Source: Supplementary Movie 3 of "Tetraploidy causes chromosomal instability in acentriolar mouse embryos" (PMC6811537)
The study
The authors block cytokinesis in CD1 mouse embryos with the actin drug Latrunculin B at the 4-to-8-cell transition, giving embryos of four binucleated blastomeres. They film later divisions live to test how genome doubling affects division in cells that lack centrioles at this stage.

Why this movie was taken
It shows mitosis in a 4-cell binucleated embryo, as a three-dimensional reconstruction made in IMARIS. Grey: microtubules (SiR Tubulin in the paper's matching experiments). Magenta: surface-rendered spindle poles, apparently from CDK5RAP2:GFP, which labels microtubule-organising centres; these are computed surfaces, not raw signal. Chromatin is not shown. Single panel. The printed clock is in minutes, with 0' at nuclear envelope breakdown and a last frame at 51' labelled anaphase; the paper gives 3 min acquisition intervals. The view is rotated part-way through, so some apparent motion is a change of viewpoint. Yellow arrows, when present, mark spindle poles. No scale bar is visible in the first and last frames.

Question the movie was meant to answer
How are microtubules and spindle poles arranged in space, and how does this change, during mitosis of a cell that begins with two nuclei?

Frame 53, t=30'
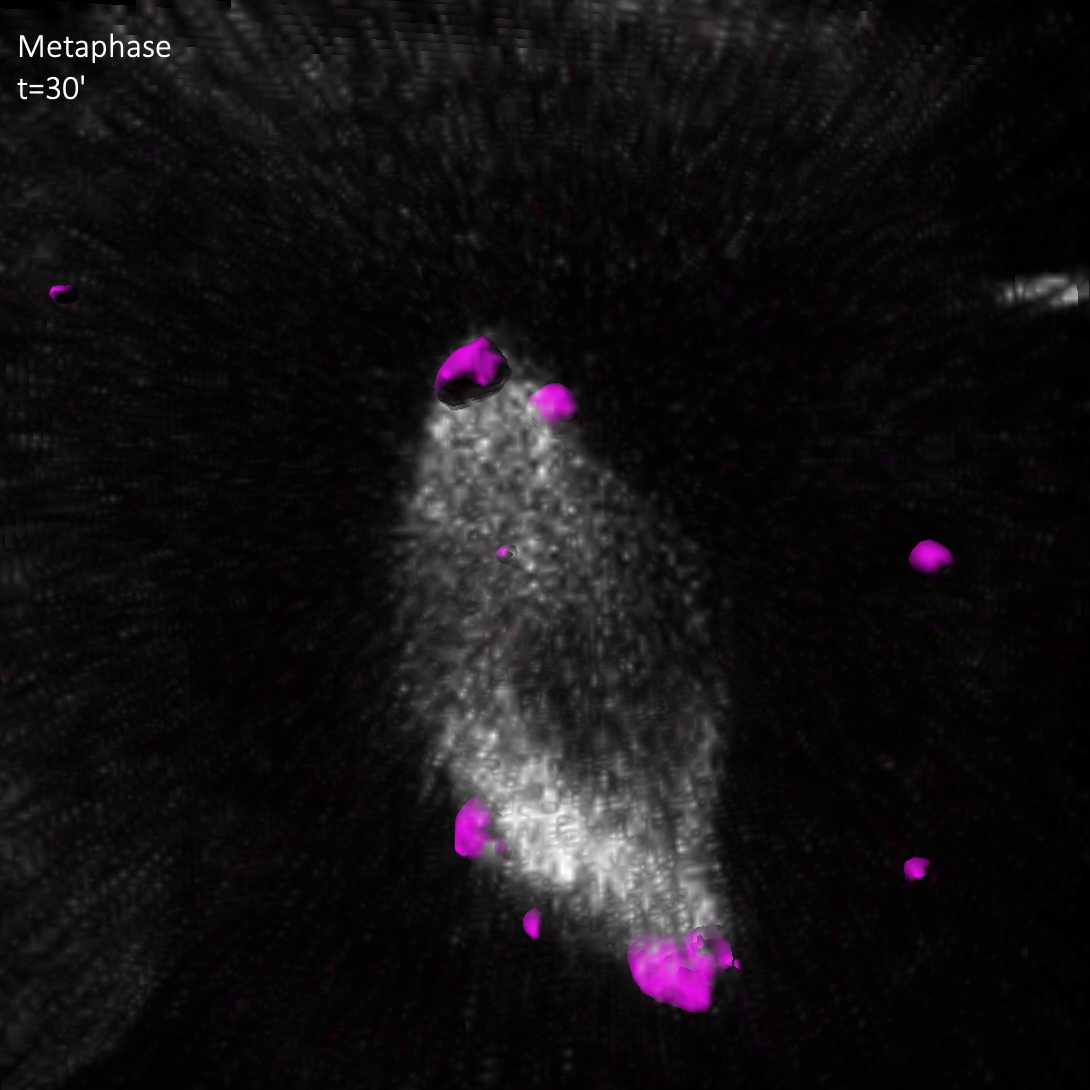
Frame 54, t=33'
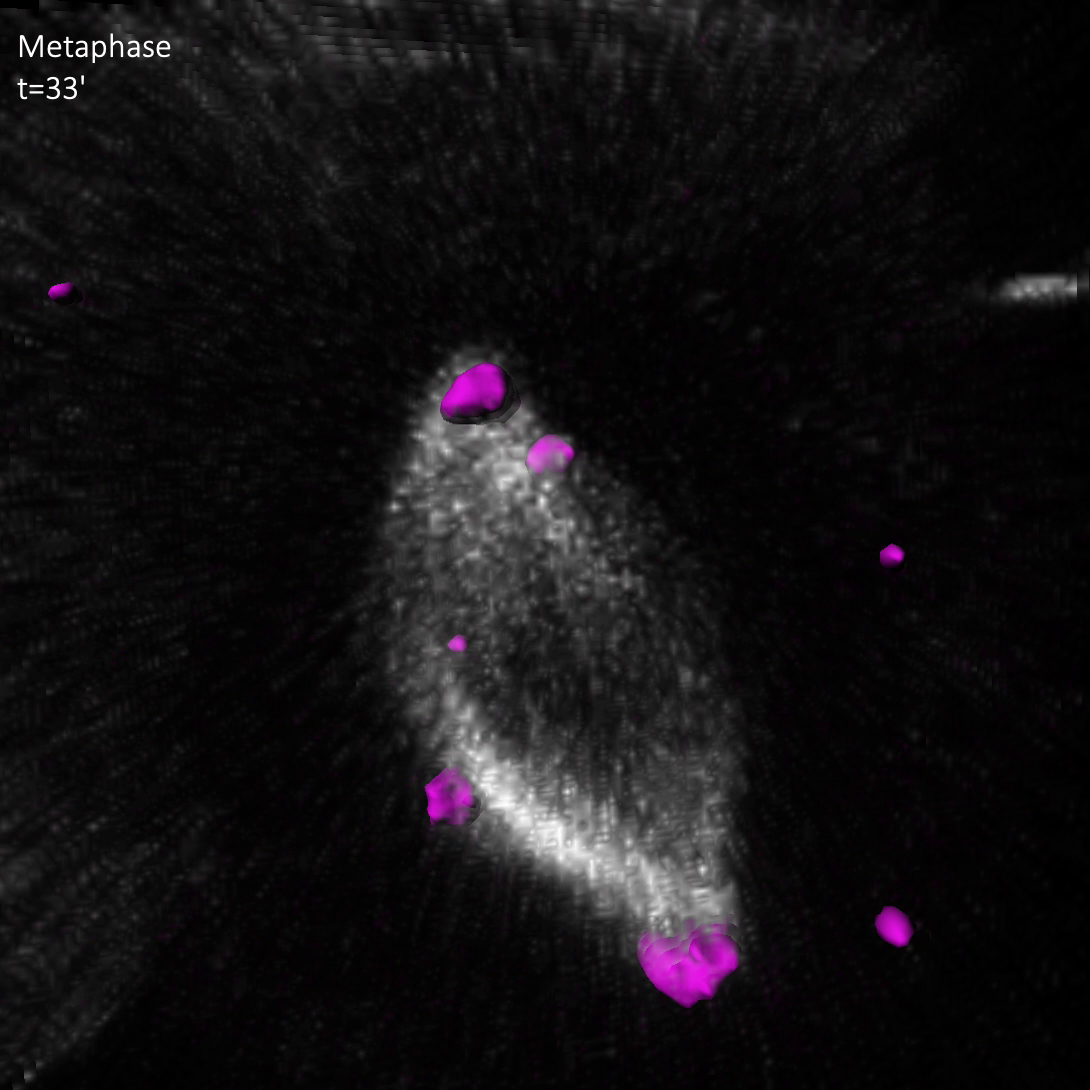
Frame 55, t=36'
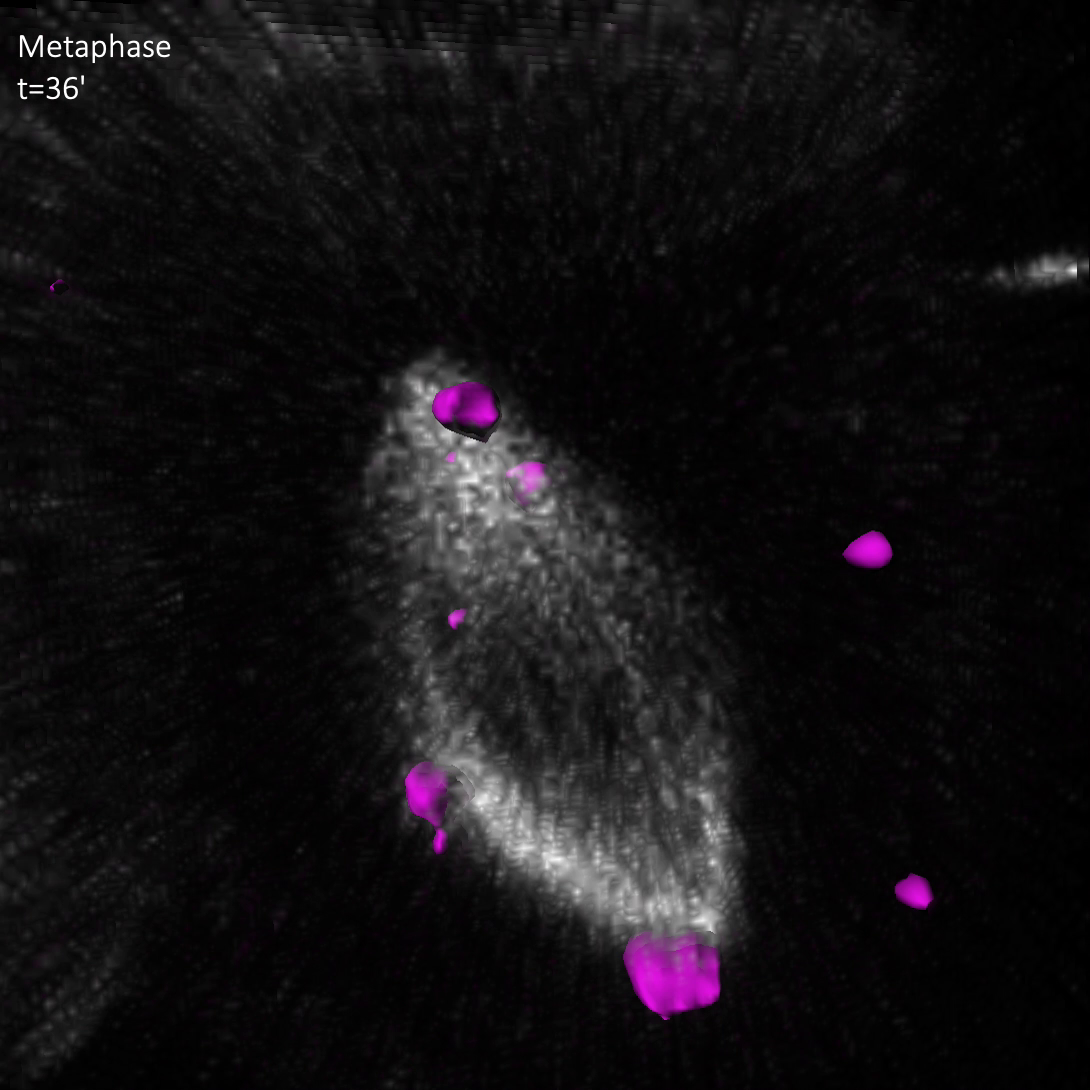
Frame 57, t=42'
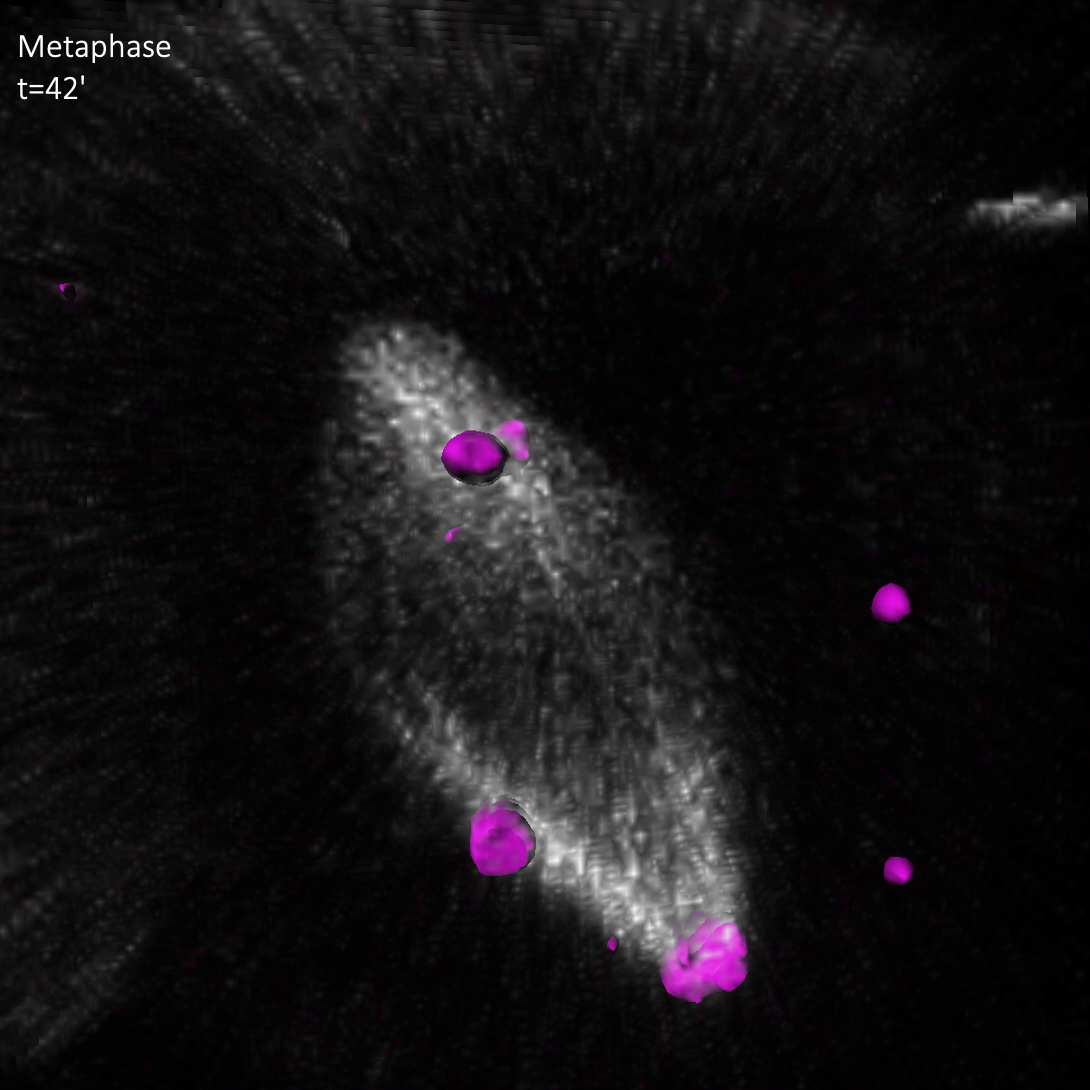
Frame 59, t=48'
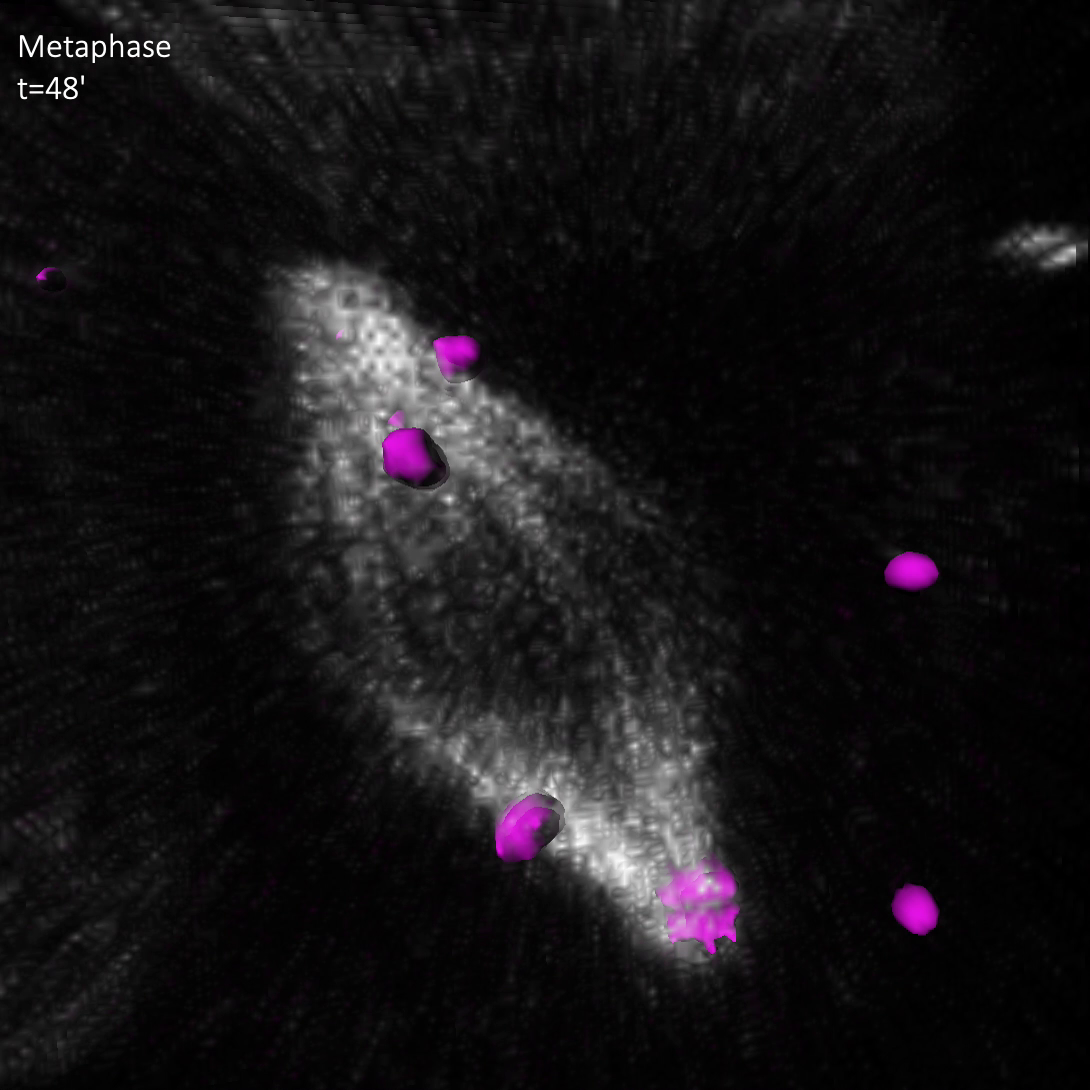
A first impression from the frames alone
A minor MTOC moves steadily poleward through metaphase while the main poles stay unmerged. The notes treat the mid-spindle foci as threshold flicker. From 33' to 42', however, one tiny focus can be followed in every 3 min frame. Its distance to the outer pole falls from roughly 87 to 72, 45 and 28 contact-sheet pixels, and by 45' a tiny focus lies beside that pole. That is about 3% of spindle length per minute. The outer pole itself drifts the opposite way, so a whole-spindle tilt does not easily explain the approach. Inference: the focus rides poleward flux or is carried by dynein. Small MTOCs would then still be gathered while large pole bodies are not, which suggests a size or position limit on clustering. The focus seen at 30' lies elsewhere and may be a different one, so the track starts at 33'.

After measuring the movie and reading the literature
A small spindle-protein speck drifts toward one pole
In each of two mouse embryo cells that began division with two nuclei, one tiny speck of a spindle-pole protein appears to drift toward a pole during metaphase, but these are flat views of turning spindles, another speck did not drift, and in the main movie most of the measured approach comes from the pole body moving inward.

What could not be settled comes first. These are projections of turning spindles, so transport and tilt cannot be fully separated, and my rigid-tilt test could not reject even shuffled data.

Mouse blastomeres at this stage build spindles without centrioles, from a few organising centres. The question is whether minor CDK5RAP2 foci are still gathered to a pole in metaphase.

The first reader's track is in the pixels: from 33' to 42' one tiny surface climbs the screen and its distance to the upper body falls from 255 to 84 px. A matching, unarrowed dot is in the raw projection in Supplementary Fig. 5a, so it is not just a rendered surface.

The movement was overstated. The upper body itself slides inward, from about 30 to about 150 px behind the microtubule tip. Against that tip the focus gains only about 40 px in 9 min, and nothing in the last step. This is about 0.16 um/min, below the flux of about 0.4-0.45 um/min plotted for the next division.

Tilt was dismissed too easily. The upper body looks to be in front of the spindle and the focus embedded (cue weakly calibrated), and objects at different depths move oppositely when a spindle turns. 'Arrival' is ambiguous, since another speck was beside the body at 36'.

The second binucleated cell gives both the best support and a counterexample. In Movie 2, with signal shown directly, focus A approaches the large pole from 150 to 56 px over seven time points, and moves from 62 to 124 px away from the chromosome plate while the plate keeps its place in the spindle. Focus B stays 136-156 px from the plate: its approach is only the pole moving. The diploid Movie 1 has no interior focus to follow.

So of three foci in two cells, one moves clearly, one weakly and one not. I infer slightly less than even odds for a real poleward component. Cause is untested: flux, dynein and kinesin-14 are not distinguished. A size limit on clustering is unsupported, since the large lower poles also draw together by anaphase, and HSET carries CDK5RAP2 condensates regardless of size in other cells.

The paper counts foci but does not describe this movement. Poleward sorting of acentriolar centres is known in mouse oocytes, so this is at most a new setting for a known behaviour.

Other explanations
1. Whole-spindle tilt with the focus and upper body at different depths, about 0.35 as the main cause. FOR: the bodies judged to be in front (upper, lower-left) move down the screen while the deeper focus and upper-right pole move up. The reader's argument that opposite motion makes tilt unlikely is wrong: tilt at unequal depths predicts it. A rigid model with about 22 degrees of turn fits four poles plus focus to 6 px rms. AGAINST: it needs a focus-to-upper-body depth gap of about 416 px, against about 180 px between the upper body and an interior focus at 21'. Shuffled focus times fit equally well, so this test decides nothing.
2. Different foci crossing the surface threshold, about 0.15. FOR: foci elsewhere at 27'-30', changing areas. AGAINST: one mid-spindle candidate per frame, a nearly straight path, a raw counterpart, and Movie 2, which is not surface-rendered.
3. A size limit on clustering, about 0.05. AGAINST: the large lower pair also converges, and one small Movie 2 focus does not move. Nothing here tests it.

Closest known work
Nearest: PMC5797964 (opened). Acentriolar MTOCs scattered along mouse oocyte spindles are progressively sorted to the poles along the central array, measured in 3D; kinesin-14 speeds it. Same: small MTOCs moving poleward in an already bipolar acentriolar mouse spindle. Different: meiosis, hours, many foci. What is left as new is only the setting (metaphase of binucleated embryo mitosis), on 2 apparent tracks.
PMC4501430 (opened): oocyte MTOCs fragment, then regroup and merge into two poles (dynein, KIF11).
PMC13159102 (opened): HSET carries CDK5RAP2 condensates to minus ends independently of size; overexpressed CDK5RAP2 foci cluster into poles by metaphase in HeLa. Same marker and direction; centriolar cancer cells.
PMC3898710 (abstract only): acentriolar embryo spindles need Plk4.
PMC6811537 (source): flux about 0.4-0.45 um/min.

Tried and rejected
Outline at a high threshold failed for frames 56, 57 and 59; redone with other smoothing and three thresholds. Rigid structure-from-motion on poles plus focus: permuted focus times give equal rms (5.3-9.5 versus 6.2 px), so it neither supports nor excludes tilt. Depth from grey overlay is weakly calibrated. The Movie 2 outline at threshold 22 leaks at frame 57; threshold 30 is quoted. The Movie 2 second focus, tested against the chromosome plate, came out stationary. Eight literature searches gave no tracking of minor MTOCs in embryo mitosis.

